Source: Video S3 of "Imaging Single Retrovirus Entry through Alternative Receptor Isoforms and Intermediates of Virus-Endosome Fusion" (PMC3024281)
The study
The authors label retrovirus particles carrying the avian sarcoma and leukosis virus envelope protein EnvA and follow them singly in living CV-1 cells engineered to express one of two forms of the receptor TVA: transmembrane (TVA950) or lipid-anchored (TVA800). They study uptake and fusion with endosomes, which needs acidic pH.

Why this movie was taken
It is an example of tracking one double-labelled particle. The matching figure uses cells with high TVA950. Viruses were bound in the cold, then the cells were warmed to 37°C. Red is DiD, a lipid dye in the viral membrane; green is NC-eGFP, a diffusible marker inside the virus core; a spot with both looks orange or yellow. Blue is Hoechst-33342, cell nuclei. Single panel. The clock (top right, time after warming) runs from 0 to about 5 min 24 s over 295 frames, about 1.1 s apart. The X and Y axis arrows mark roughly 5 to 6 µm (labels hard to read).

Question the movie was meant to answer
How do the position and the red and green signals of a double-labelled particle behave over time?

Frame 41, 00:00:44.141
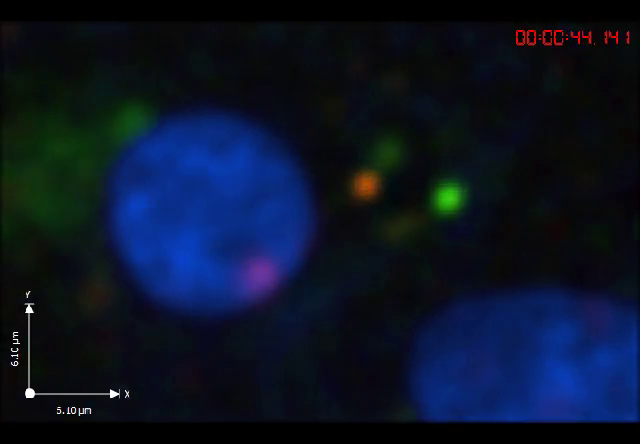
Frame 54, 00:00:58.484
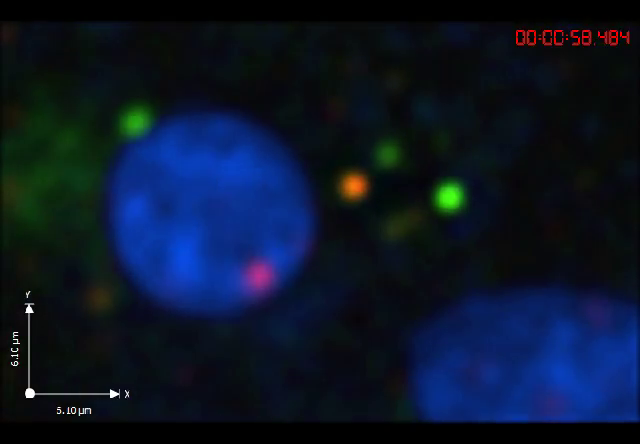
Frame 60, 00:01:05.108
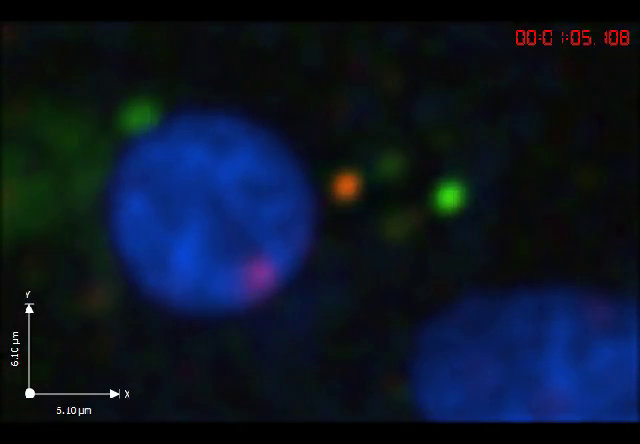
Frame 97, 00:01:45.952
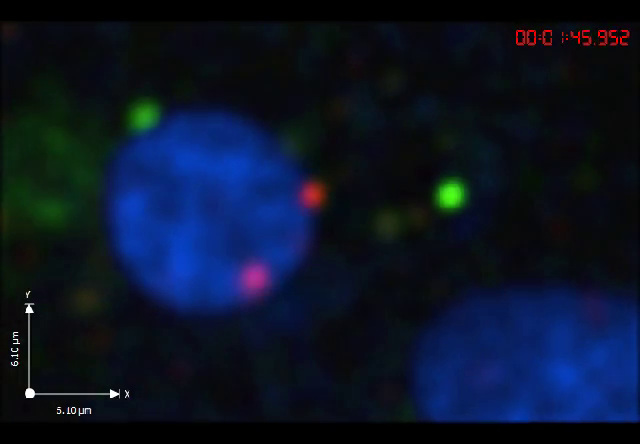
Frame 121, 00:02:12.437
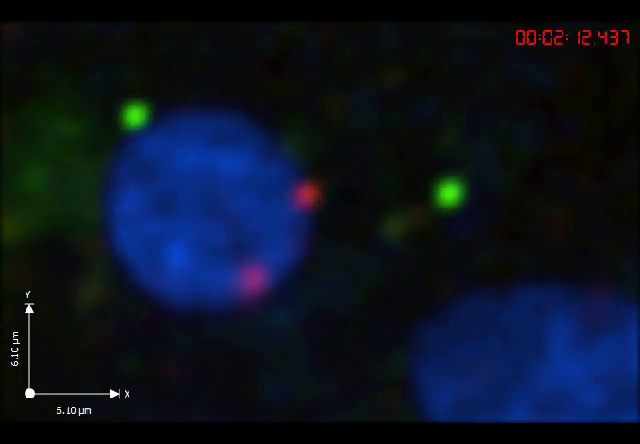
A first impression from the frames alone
Core signal falls over about 12 s while DiD stays compact, slower than simple free diffusion through a wide pore. The frames show NC-eGFP holding until about 1 min 31 s, then falling to a faint trace by 1 min 46 s. DiD remains one spot and the neighbouring NC-eGFP particle keeps its signal, so bleaching and field focus do not explain the loss. Freed small core protein should leave a wide pore in roughly a second (established diffusion reasoning). A multi-second fall therefore suggests a restrictive or flickering pore, progressive uncoating of the marker inside the core, or acid quenching of eGFP in an unfused virion. This is the central event of the movie, and these labels leave its mechanism open.

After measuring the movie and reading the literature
Virus core marker fades over several seconds
As one virus reaches the edge of the nucleus, its internal green marker fades over several seconds while its red membrane marker stays as one spot, a speed that lies inside the range of release times the authors already plotted.

A retrovirus that fuses with an endosome opens a pore through which small proteins escape into the cytosol. Here one virus, green inside and red in its membrane, reaches the edge of a nucleus and loses its green. The first reader asked whether a loss of about 12 s is too slow for simple escape. No inhibitor or pH test exists for this particle, so the mechanism is inferred.

The loss is real in this 1 particle. Green fades from frame 83 to 93-96 while red remains one spot. The green-to-red ratio drops from 0.41 to 0.18, and much later to about 0.03. Green is already falling at frames 84-88, when red and the neighbour are steady; the neighbour later recovers fully from a focus dip. Bleaching and field focus do not account for the loss.

The rate is insecure. A one-frame drop is disfavoured on 2 of 5 measures and not excluded on 3. The half-time is roughly 1-6 s. A focus dip and movement in depth cover about half the window. Whether green held steady before is also unclear: peak ratio had fallen earlier, integrated signal had not, and a dim green object disturbs both.

The source paper answers the question for the population. It presents this movie as pore formation, finds release lasting seconds to minutes, and attributes the spread to pore size. Saponin frees the marker within seconds, so the core does not hold it back. In high-TVA950 cells most half-times lie in the first 10 s bin, where this particle falls. Losses under 5 min nearly vanish with a fusion inhibitor. Flicker is shown for other cell lines.

Acid quenching remains the main rival. In the paper's other movies an external pH sensor goes dark in about 3-5 s, so speed does not separate the two. Supplementary Fig S3 shows that receptor-primed virions keep over 90% of their green in external acid, and that even full internal acidification leaves 25-45%. The first fall here, to about 43% of its prior ratio, is no deeper than that; the later decline to under 10% is deeper, though clipped display levels could exaggerate it.

The best reading is ordinary content release through a pore of usual size, about 80%. A two-stage release would be slightly new for this cell type, but only 1 of 3 measures favours it. Low interest: the finding restates what the paper measures.

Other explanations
1. Acid quenching of eGFP in an unfused, leaky virion: about 10%. For: external pHluorin in S1 and S2 goes dark in 3-5 s, so speed alone does not exclude it; a membrane-permeant acid quenches intraviral eGFP over about 15-35 s to 25-45% (Fig S3), similar in depth to the 102-125 s plateau here. Against: receptor-primed virions in non-permeant acid keep above 90% of eGFP for 2 min (Fig S3, immobilised virions, not in cells); quenching with R99 was slow and often incomplete (Fig 4C); later G/R near zero. The authors say S3 does not rule out permeabilisation after longer receptor activation or with a target membrane.
2. Progressive uncoating or core retention: about 2%. Against: saponin release (Fig 6A); PMC3739801 found no significant GFP entrapment in HIV-1 capsids.
3. Pore flicker or staged release, as a variant of the main reading: about 10%. For: aperture green prefers two steps (BIC 461.6 against 476.8) and looks like Fig 7. Against: in aperture G/R a straight line fits better (-685.7 against -681.5); flux prefers one fall (-545.2 against -535.6).
4. Focus or z motion making an abrupt loss look gradual: about 30% as a contributor to the apparent slowness; not the cause of the loss, since green falls at frames 84-88 with DiD and neighbour steady.
5. Bleaching: below 5% as the cause of the fall; the neighbour is stable to the end, though its centre is clipped.

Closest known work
PMC3024281 (source, opened): same event, same interpretation and the same reasoning from release rate to pore size; what is left is only this particle's own approximate rate.
PMC4065388 (opened, passages): ASLV-A content release in TVA800/TVA950 cells, with a two-step release read as transient pore closure; different marker (mKate2).
PMC3739801 (opened, passages): HIV-1 content release with a rise in intraviral pH, no significant GFP entrapment in capsids; different core.
PMC3349758 (opened, one passage): synchronised ASLV fusion after NH4Cl removal; no release-rate data found with the words searched.

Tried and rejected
Gaussian fits of the neighbour failed in most frames, 176 of 295, so apertures were used. Two-step reading not upheld across measures. A doubled frame interval suggested by Fig 4A was rejected by eye (the 206 s gap roughly fits the movie clock with an offset). No duplicate frames. Sensitivity check: the S1 quench is resolved as a 3-frame fall, so an abrupt loss can be seen, though in a less compressed, stationary case.

